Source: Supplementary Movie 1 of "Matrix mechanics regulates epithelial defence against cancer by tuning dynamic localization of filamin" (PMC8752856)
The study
The authors mix normal epithelial cells with cells that can be switched on to make an oncogenic protein, grow them as one monolayer on hydrogels of different stiffness, and test whether matrix stiffness affects how the two cell types interact.

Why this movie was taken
It is part of the basic description of the cell model. MDCK (dog kidney) cells carrying doxycycline-inducible, GFP-tagged HRasV12, a constitutively active Ras, were mixed with unlabelled wild-type MDCK cells (about 1 to 40) and grown to a confluent monolayer; doxycycline was then added to switch on HRasV12. Top panel: transmitted light (DIC). Bottom panel: green fluorescence, GFP-HRasV12, of the same field; wild-type cells carry no label. One image per hour, followed up to 23 h after induction; 23 frames, no clock printed, so the exact time of the first frame is unsure. Scale bar 60 µm. The gel stiffness used for this movie is not stated.

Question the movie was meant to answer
After HRasV12 is switched on, do the green cells change in shape, brightness or position relative to the surrounding monolayer, and when?

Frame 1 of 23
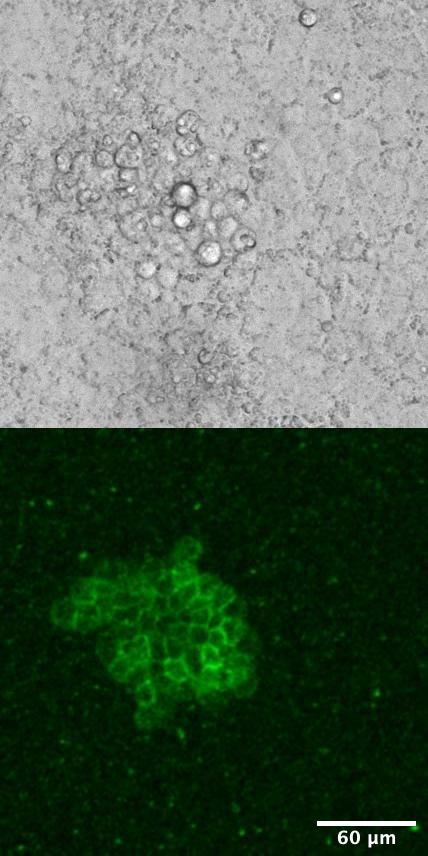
The system is a confluent MDCK epithelium containing a patch of cells that can be made to express GFP-HRasV12. Wild-type cells normally hold a flat, sealed sheet through E-cadherin junctions and actomyosin tension, and in other work such sheets often squeeze single Ras-transformed neighbours out apically. HRasV12 is locked in its GTP-bound state and drives MAPK and PI3K signalling, which can alter contractility, adhesion and cell height. The experiment asks whether this switch changes the mutant cells' shape or place among their neighbours.

Expression has already begun: GFP-HRasV12 outlines several dozen cells, as expected for a lipid-anchored protein at the plasma membrane, with dark interiors. Its level differs between cells, probably because they respond unequally to doxycycline. The mutant cells sit together in one cohesive, irregular colony about 120 µm across, with lobes reaching into unlabelled territory. They probably grew from one or a few founders, so wild-type cells contact only the outermost ones. Many central cells are still polygonal and packed like an epithelium, but transmitted light shows rounded, refractile bodies over the colony, while the surrounding sheet looks flat. Some mutant cells may already be bulging apically, although loosely attached or dying cells would look similar; one frame cannot tell.

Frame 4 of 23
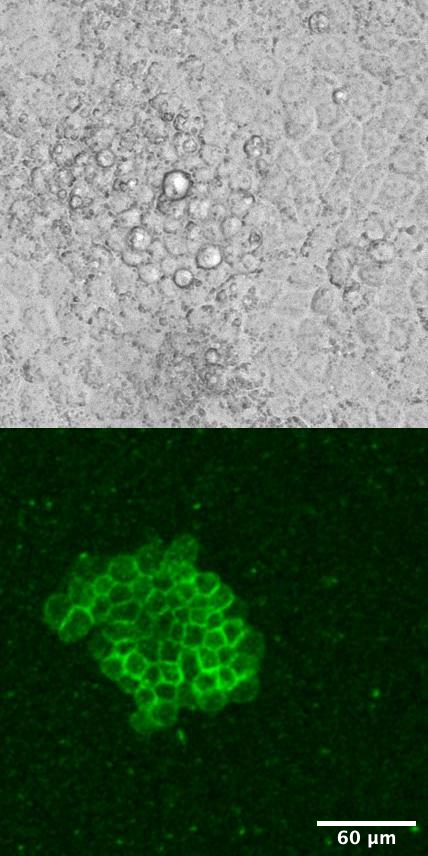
The mutant cells keep accumulating GFP-HRasV12 at their membranes while holding together as one epithelial colony. Over these three hours their outlines become somewhat brighter and much more continuous, fitting continued synthesis and delivery of lipid-anchored Ras. Wild-type borders also become visible in transmitted light, so a change in focus probably accounts for part of this sharpening.

Signal is strongest where mutant cells touch and fainter along many edges facing wild-type cells, probably because two labelled membranes lie together at mutant–mutant contacts. Interior cells stay polygonal, whereas several rim cells show smooth, convex outlines. This could reflect rising cortical tension or weak adhesion to wild-type neighbours, but focus makes the timing uncertain. The labelled footprint widens a little, from about 122 to 131 µm, mainly where one lobe reaches outward, though brighter rim cells may simply be easier to see. Neither invasion nor expulsion is evident.

The refractile bodies are of two kinds. The largest has no matching GFP ring, so it is probably a loose cell lying on the colony, and some small bodies shift from hour to hour. Paler round bodies in the half of the colony away from it sit over GFP rings, and this match improves by frame 4, so individual mutant cells are probably beginning to dome.

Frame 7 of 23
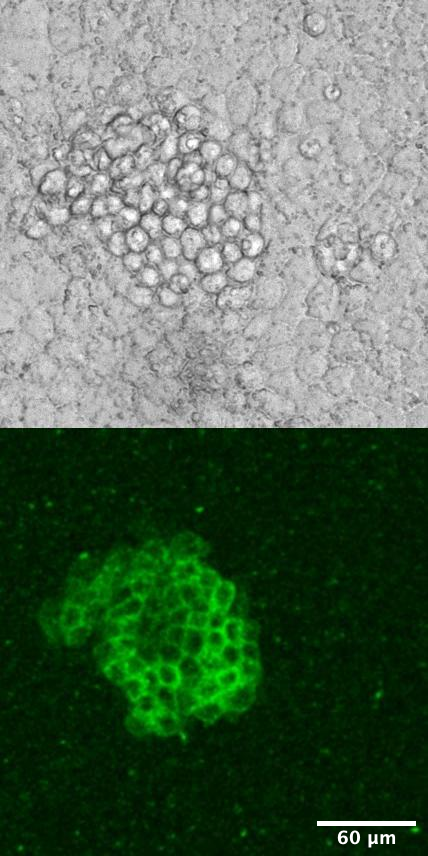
The mutant colony is changing shape collectively: its cells round up and probably grow taller, while the wild-type sheet around them stays flat. Scattered cells were already doming, but the change is marked between frames 5 and 6, and by frame 7 tightly packed, domed cells fill nearly the whole GFP-HRasV12 footprint, each dome lying largely over one labelled ring. GFP-HRasV12 has been rising smoothly and makes no comparable jump, so the shape change looks more like a threshold response than a copy of the Ras level.

GFP-HRasV12 shifts from thin, straight junctional lines to thicker, hazier rings, as expected if membranes curve out of the focal plane. A focus change probably exaggerates the step, but would not by itself dome only the mutant cells. In other MDCK work, contact with normal cells makes RasV12 cells round and contractile through EphA2, and mutants behind the margin round up too (PMC6548300); that would suit rounding throughout this colony, although neither EphA2 nor contractility is reported here. The colony stays cohesive with a similar footprint, without spreading sideways. Doming could be the start of apical extrusion; one plane cannot show whether cells are lifting. A small unlabelled cluster nearby also looks rounded, so rounding alone is not proof of HRasV12 action.

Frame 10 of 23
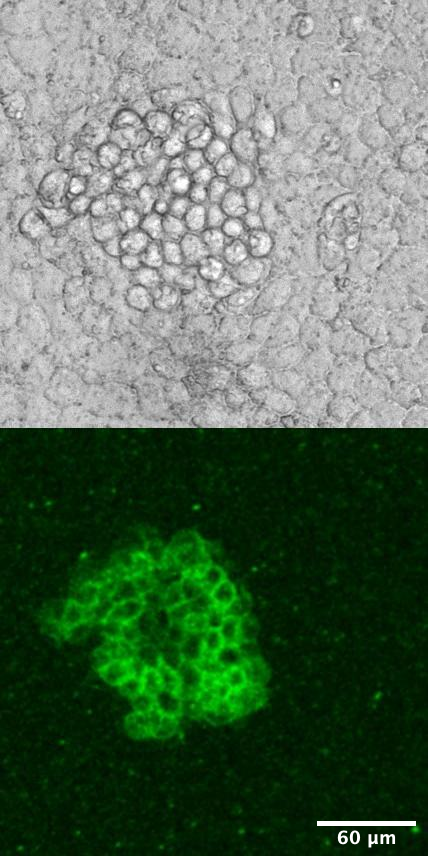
The mutant colony holds its rounded state and is now changing its internal packing, without any labelled cell seen to leave. Domed cells still fill the GFP-HRasV12 footprint. Frames 7 and 8 are so alike that they were probably taken well under an hour apart, so this interval may span nearer two hours than three; even so, rounding of the whole colony for that long is unlikely to be a passing mitotic or focus event. In one rim lobe, distinct rings give way by frame 10 to crowded, overlapping contours, and the edge bulges outward by roughly half a cell. Cells there are probably overlapping at different heights, as if lateral packing were giving way to piling; a single focal plane cannot prove it.

The centre stays dimmer although transmitted light shows cells there, so this fits lower expression or membranes out of focus better than cell loss. A small dark gap appears in frame 10, too brief to interpret.

Some unlabelled cells along one flank become elongated and outlined, perhaps deformed by the colony, though sharper borders elsewhere suggest focus contributes. The rounded unlabelled cluster farther off loses its adjacent round body instead of expanding, so collective rounding across dozens of cells remains particular to the mutants.

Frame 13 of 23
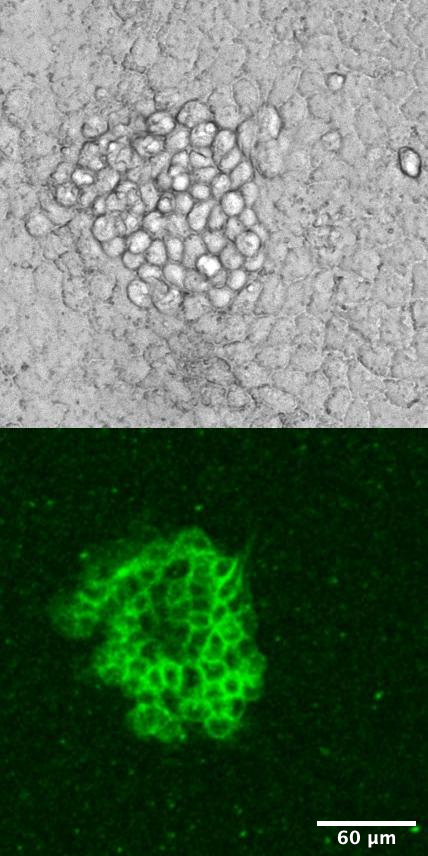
The mutant cells stay rounded and attached to one another, but they keep rearranging within the colony. The rim lobe that looked piled up in frame 10 resolves into distinct GFP-HRasV12 rings by frame 11 and stays readable, so the earlier suggestion of lasting piling is weakened; those cells were probably only tilted or briefly overlapping. Along the adjoining flank, rim cells become elongated, and their bright borders line up as the edge straightens, suggesting tension along it or compression by wild-type neighbours, neither measured here. By frame 13 a faint labelled strand extends from the shoulder of this flank, perhaps a thin protrusion or stretched membrane; one frame cannot establish invasion.

The opposite lobe becomes hazier and draws in, narrowing the labelled colony by about 10 µm, yet its area barely shrinks and no labelled cell visibly leaves. Central outlines remain traceable, arguing against a hole.

Wild-type territory is not uniformly quiet. Just outside the shoulder, two or three unlabelled cells round up in frames 12 and 13, perhaps squeezed by the colony, while the rounded unlabelled cluster farther away fades into the flat sheet. Rounding is therefore not exclusive to visibly labelled cells, although only the mutants do it as a whole colony.

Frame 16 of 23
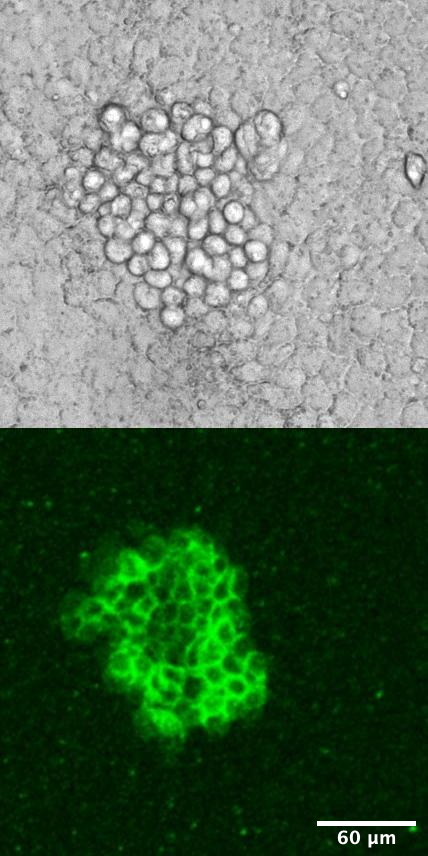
The mutant cells round up further and the colony draws its edges in, its labelled area falling by roughly 8%. By frame 16 transmitted light shows more nearly spherical cells with deeper clefts, as expected if cortical tension increasingly outweighs lateral adhesion, though neither is measured. Compaction with doming would also suit cells being squeezed upward by the wild-type sheet, but one focal plane cannot show whether they have begun to lift. GFP-HRasV12 brightens and fills patches along the rim from frame 15. Continued synthesis may contribute, but the patchiness suggests tilted or overlapping membranes. Some domed rim cells coincide only with faint haze, so they probably sit above the fluorescence focal plane, partly reviving the piling idea.

The labelled strand persists through frame 15 and is gone by frame 16, while the elongated flank cells beside it shorten. This fits a stretched membrane or transient protrusion being withdrawn, and argues against sustained invasion. Fine outlines in the dim centre confirm that cells remain there.

Beside that shoulder, the unlabelled group that had begun to round now forms a larger, conspicuous dome. Its cells may be squeezed by the colony or be very poorly expressing mutants; no GFP-HRasV12 can be made out in them.

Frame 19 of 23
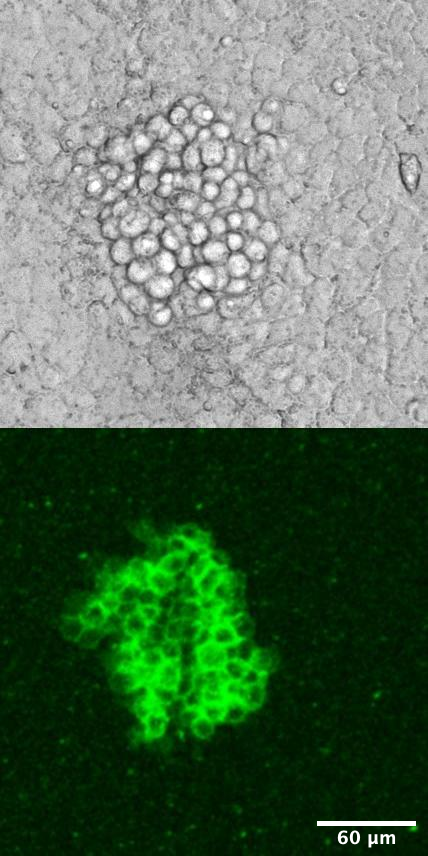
The mutant cells keep rearranging as a crowded, rounded mass, and a cleft opens in it. The dim centre narrows as bright cells crowd in from both flanks, and by frame 19 a dark cleft roughly 25 µm long runs down from it toward the lower rim. Mutant–mutant contacts may be loosening along this line, though a deep fold leaving the focal plane would look the same. Transmitted light shows domed cells on both sides and the outlines stay continuous above the cleft, so this is neither colony loss nor a split into two.

GFP-HRasV12 now fills broad patches, and the domes no longer sit as neatly over single labelled rings as they did soon after rounding. Both suggest cells overlapping at different heights, with further synthesis adding to the brightness.

One much larger GFP ring appears near the cleft line in frame 17, over a bright round cell, and is gone an hour later. It could be a mitotic cell, but no division can be traced.

The domed unlabelled group beside the shoulder is still swollen in frame 17 and has collapsed by frame 18, leaving a few small round cells, so its doming lasted about five hours and was reversible, unlike the mutants'. No labelled cell clearly leaves the colony.

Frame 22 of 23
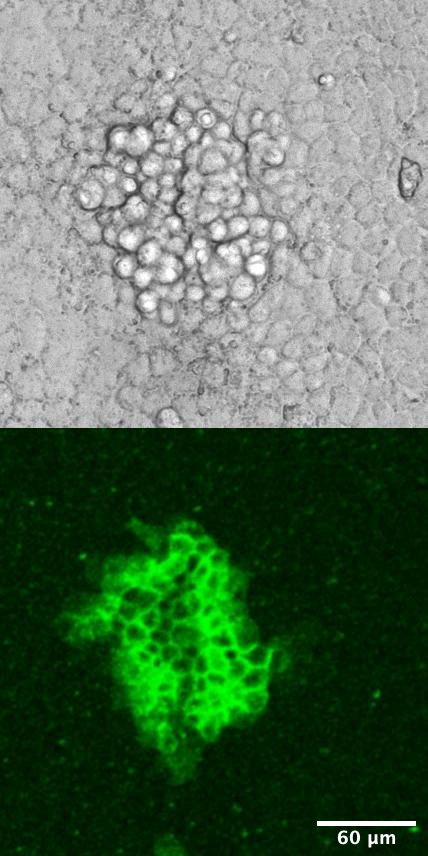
The mutant colony becomes more uneven in height, and for the first time a labelled cell appears outside it. In frame 20 a round body sits about 35 µm beyond the lower rim; it stays put for an hour, then a similar one lies about 60 µm from that rim in frame 22. A faint GFP-HRasV12 patch matches it at each position, so this is probably one loosened mutant resting above the sheet and focal plane. A refractile cell that topped the lower rim through frame 19 is missing there in frame 20 and is a candidate source, but the departure was not caught, so apical extrusion of this cell is only a possibility.

Faint labelled extensions differ in how long they last. One flap at the upper edge, visible since about frame 18–19, persists through frame 22; a T-shaped strand almost 50 µm wide between the lower rim and the loose body is seen only in frame 21. These may be protrusions or stretched membrane. On the opposite side of the rim, a round labelled cell bulges outward but stays attached.

GFP-HRasV12 outlines reconnect across most of the cleft from frame 20. Transmitted light still shows deep grooves and larger domes, so rounded tops probably separate while cells remain joined at another level.

The unlabelled group by the shoulder domes again, so its earlier collapse was not final.

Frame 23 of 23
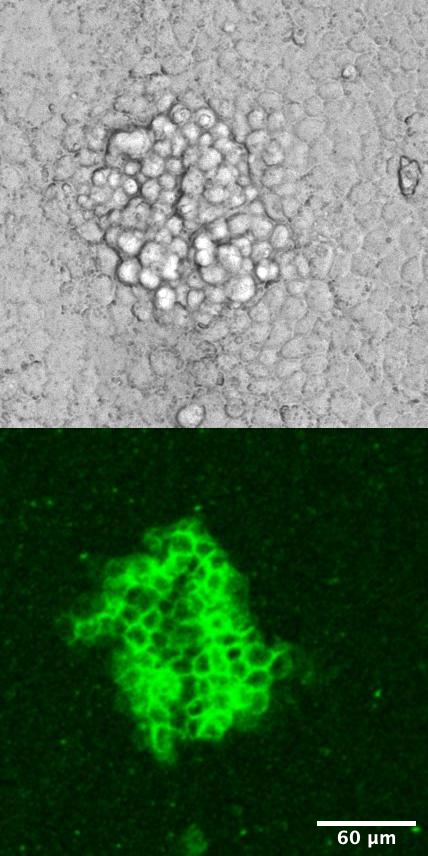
The mutant colony ends the movie rounded and cohesive, in the same place within the wild-type field. Deep grooves separate its domes, and one that was shorter two hours ago now reaches the flank below the shoulder, yet GFP-HRasV12 outlines stay joined across most of the colony, fitting cells that part at one level but adhere at another. A gap persists near the lower rim.

The side extension is an intact, ring-shaped rim cell, still attached, with only faint label beyond it. The upper flap draws back and the lower haze disappears, so neither has become sustained invasion. Near this rim, a large round mutant crossed by a line in frame 22 is replaced by smaller, adjoining bright bodies, so it has probably divided or begun to fragment.

The round body outside shifts about 13 µm sideways and its faint GFP patch follows, strengthening the case for a loose labelled cell. The unlabelled shoulder group flattens again.

Overall, GFP-HRasV12 rises about threefold; the mutants dome, most abruptly between frames 5 and 6, and stay domed. The colony is not shed as a whole, but doming of this kind is what an extrusion in progress would look like from above, and one plane cannot show whether cells have left the substrate. Without an uninduced or GFP-only control, causation by Ras remains an inference.

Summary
HRasV12 is a constitutively active, membrane-anchored Ras whose signalling can alter cortical contractility and adhesion. Here its GFP tag outlines a cohesive colony of several dozen mutant cells within a flat, unlabelled MDCK sheet. Times count from frame 1, because the exact delay after doxycycline is unknown; frames 7 and 8 are nearly identical, so later times may be up to an hour too long.

At 0 h GFP-HRasV12 is already visible and most interior mutant cells are polygonal, with scattered paler domes. Doming builds slowly, then steps up at about 4–5 h (frames 5–6), and by 6 h domes fill nearly the whole labelled footprint. The cells stay domed to the end. The footprint widens slightly until about frame 11, contracts by roughly a tenth by frames 16–18, and lengthens again. Around 18 h (frame 19) a cleft opens, but outlines largely reconnect from frame 20, while grooves persist between the domes. From 19 h (frame 20) one probably labelled, loose round cell lies outside the colony. The authors' caption calls this movie extrusion of HRasV12 cells by normal cells. What can be seen is collective doming and compaction, consistent with extrusion in progress; the colony is not shed, and no sustained invasion is seen. In other MDCK work, normal neighbours make RasV12 cells round and contract through EphA2, including cells behind the margin (PMC6548300); neither EphA2 nor tension is measured here.

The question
Partly answered. Shape changes clearly: some mutant cells dome from the start, the colony does so abruptly between frames 5 and 6, and it stays domed through frame 23, while most surrounding cells stay flat (compare frames 1, 7 and 23). Brightness rises smoothly, to about three times the starting total by frame 23, although focus, overlap and rounding contribute, so it does not measure expression alone. Position changes modestly: the colony rearranges and its edges shift, but it stays in place; one probable mutant lies outside in frames 20–23. Height, and so whether the domed cells have left the substrate, cannot be established from one focal plane. Uncertain induction time and the absence of uninduced or GFP-only controls leave Ras causation inferred.

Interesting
First, GFP-HRasV12 rises smoothly, by only about 5% between frames 5 and 6, whereas doming jumps. Doming may require a threshold Ras dose, slow downstream changes or signals from neighbours. Focus probably sharpens the step and some doming precedes it, so confidence in its abruptness is moderate. Imaging from before induction, varying doxycycline, a pure mutant colony without wild-type cells, and an ERK reporter or MEK inhibitor would test this.

Second, an unlabelled group beside the colony's shoulder domes and flattens reversibly (rounded from frames 12–13 to 17, collapsed by 18, domed again in 22, flatter in 23). Neighbours may be squeezed, or may be very poorly expressing mutants; no GFP is detectable in them. I am moderately sure of the shape changes and unsure of their cause. Labelling wild-type cells separately and measuring traction or junction tension would help.

Third, domes and GFP rings match best around frames 7–8 and progressively lose register, while late grooves separate domes whose outlines remain largely joined (frames 22–23). Cells may be piling at different heights and parting at one level while adhering at another, which could explain why the colony stays together. Confidence is moderate without depth information. Confocal stacks with E-cadherin and myosin markers, plus E-cadherin depletion, would test it. In another movie of this study, on a stiff 90 kPa gel, a few mutant cells stayed flat and polygonal for 60 h and sent out faint labelled protrusions over 40 µm long, so lasting doming is not inevitable after HRasV12 is switched on.

